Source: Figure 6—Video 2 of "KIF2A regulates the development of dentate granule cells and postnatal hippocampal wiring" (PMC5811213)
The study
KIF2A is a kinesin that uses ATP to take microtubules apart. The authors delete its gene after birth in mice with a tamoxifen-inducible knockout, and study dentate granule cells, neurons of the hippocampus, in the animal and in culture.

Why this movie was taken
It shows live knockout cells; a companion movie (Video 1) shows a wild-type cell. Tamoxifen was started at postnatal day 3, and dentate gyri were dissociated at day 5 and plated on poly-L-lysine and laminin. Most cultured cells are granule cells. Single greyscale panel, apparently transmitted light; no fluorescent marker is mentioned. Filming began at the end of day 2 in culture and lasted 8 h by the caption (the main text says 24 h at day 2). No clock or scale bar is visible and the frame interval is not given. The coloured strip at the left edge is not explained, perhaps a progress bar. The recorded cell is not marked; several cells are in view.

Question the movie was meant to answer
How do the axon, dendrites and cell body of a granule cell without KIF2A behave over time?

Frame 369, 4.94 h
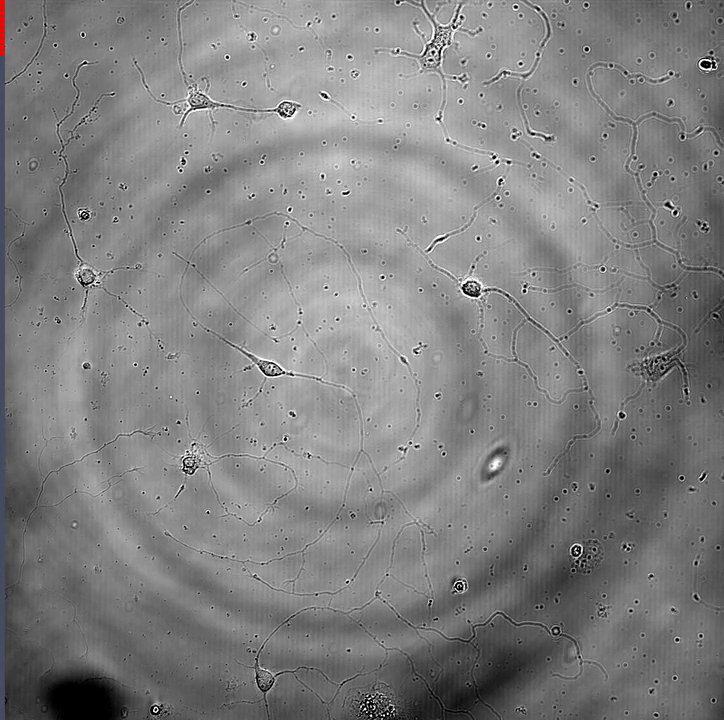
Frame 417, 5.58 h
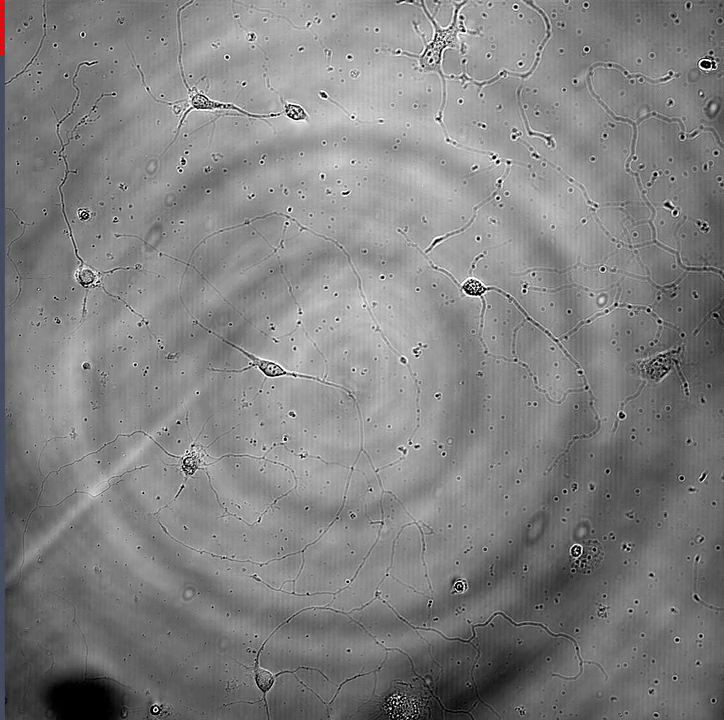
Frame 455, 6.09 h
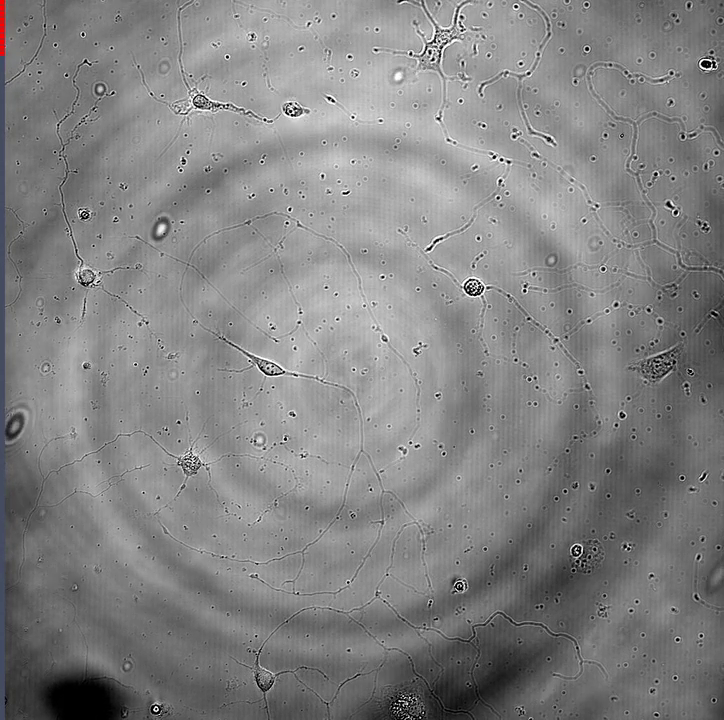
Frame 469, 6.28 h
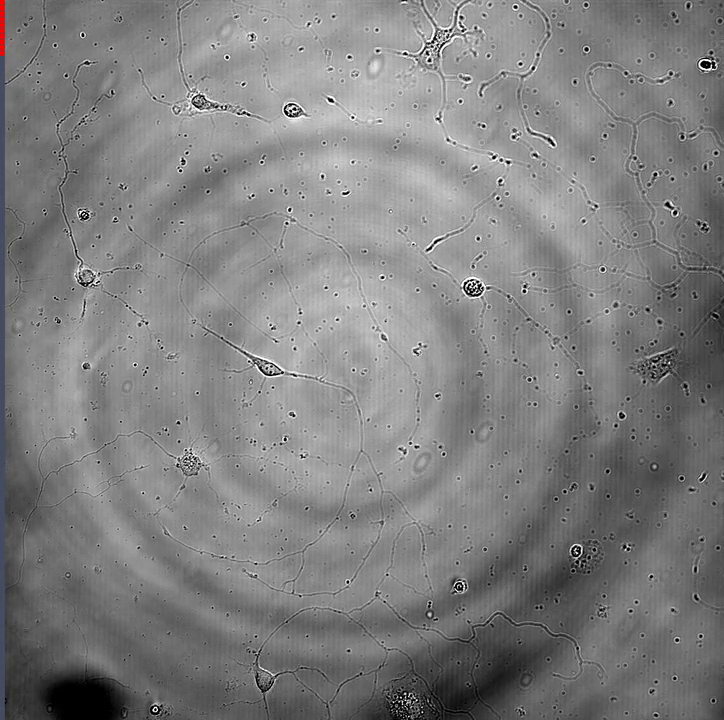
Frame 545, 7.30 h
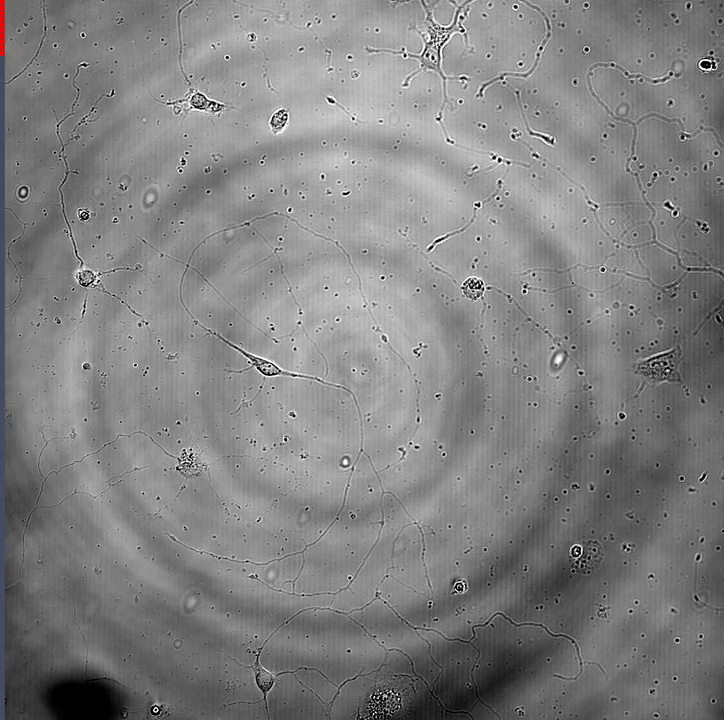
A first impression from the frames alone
A second surviving neuron appears to send a new straight neurite from its cell body toward the spindle-shaped neuron. Seen: early on this cell shows mainly an upward and a downward process. From about 4.5-5.3 h a faint line leaves its body toward the spindle-shaped neuron, and by about 6.2-8.0 h it reaches close to that neuron's outer process. Inference: if the line grows out of this body, new somatic processes occur in at least two knockout cells, which strengthens the movie's only candidate difference from wild type. Its straight course might reflect guidance by the neighbour or chance. I am not certain which cell owns it; the spindle-shaped neuron's twig also grows outward in this period.

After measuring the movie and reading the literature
The "new" neurite was already there
The thin line said to grow out of the left-hand knockout neuron at about 4.5 hours is already there, along its whole length, when filming starts; it only becomes darker near the cell, while the line that really grows in that period comes from the neighbouring spindle-shaped neuron's branches and heads the opposite way.

The claim was that a second knockout neuron, at the left edge, sends a new process from its body toward the spindle-shaped neuron at about 4.5 to 8 h. The decisive tests, absence at the start and an advancing tip, came out against it.

At full resolution the reported line joins the left neuron's lower-right margin and reaches a patch of debris in 12 of 12 sampled frames, including frame 1. Measured along a fixed path, every sixth is darker than the median displaced path in 60 of 60 time windows. The strict null is less kind: the thin outer third clears its 90th percentile in only some windows (32 of 60 for the fifth sixth on the early-frame path, 9 of 60 on the late-frame path). That null includes other neurites and debris, but the outer part therefore rests partly on the images. On the early-frame path the outer half does not brighten or darken after frame 324, so no tip arrives there.

The measure can detect growth. A branch on the spindle neuron's arbour is at background until frame 257 and then appears progressively, its far end last, at frames 357 to 407. It crosses the spindle neuron's own looping process and advances toward the left neuron, opposite to the reported direction. The reader may have combined the two lines; that is inference.

What does change in the candidate is contrast in its second and third sixths, from about 20 to 30 and 34 to 44. The cause is untested. A small focus change may contribute, since a field of small debris also gains contrast, although the cell's upward process hardly changes. An apparent straightening was not supported by measured path length.

The same left neuron loses its leftward process and most of its downward one. This is not a knockout feature on present evidence: by eye, 2 of 3 wild-type cells also fade or lose side processes, and 0 of 3 makes a new long process from the body.

The source paper already describes the real growth here: branching of the recorded cell's axon and protrusions from its body. Its stained image shows what I recognise as that cell, with the loop and crossing branch. It does not discuss the left neuron, which by rough scaling lies at or outside the panel edge.

The finding does not add a second knockout cell with a new process from its body. The statement concerns one line in one cell; it says nothing about how often knockout neurons in general make such processes. The reader's own refuter, 'the line was present faintly from the start', is met.

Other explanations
1. New neurite from the left cell body: for, contrast gain in the second and third sixths; against, visible in frame 1 and no advancing front. About 1%.
2. The line belongs to another cell and only touches this one: for, unlabelled transmitted light; against, it joins the cell margin in all 12 frames seen. About 3%.
3. Darkening wholly from focus or lighting: for, the small-debris field gains about 25% over the same time; against, the cell's upward process and a large particle barely change, the outer half does not darken, and two other processes fade. About 20% as sole cause; this rival is compatible with pre-existence.
4. Guidance by the neighbour: there is no growth to guide. Under 1%.

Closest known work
PMC5811213 (opened): same movie. Same: real branch growth of the recorded cell in these hours. Differs: it makes no claim about the left neuron, whose line is not new.
PMC5741660 (opened in passages): in cultured hippocampal neurons, actin waves travel from soma to tip, with transient growth cone retraction and size increase and no net elongation. Similar in that an existing neurite changes without lengthening; differs in that no wave was seen or tested here.
PMC5372798 (not opened, search entry only): geometry of neuronal actin waves.
Homma et al., 2003, on KIF2A and collaterals, is known here only as cited by the source; the search did not return it.
Left as new: nothing.

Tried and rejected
Re-tracing the path at every time was rejected: it jumped to neighbours and failed on known new growth. Fixed-path profiles replaced it, with displaced-path nulls and early-only and late-only paths added in a check. Repeated frames, drift, focus and downsampling were checked. Blind scoring across many movies could not be done: there is one knockout and one wild-type movie.

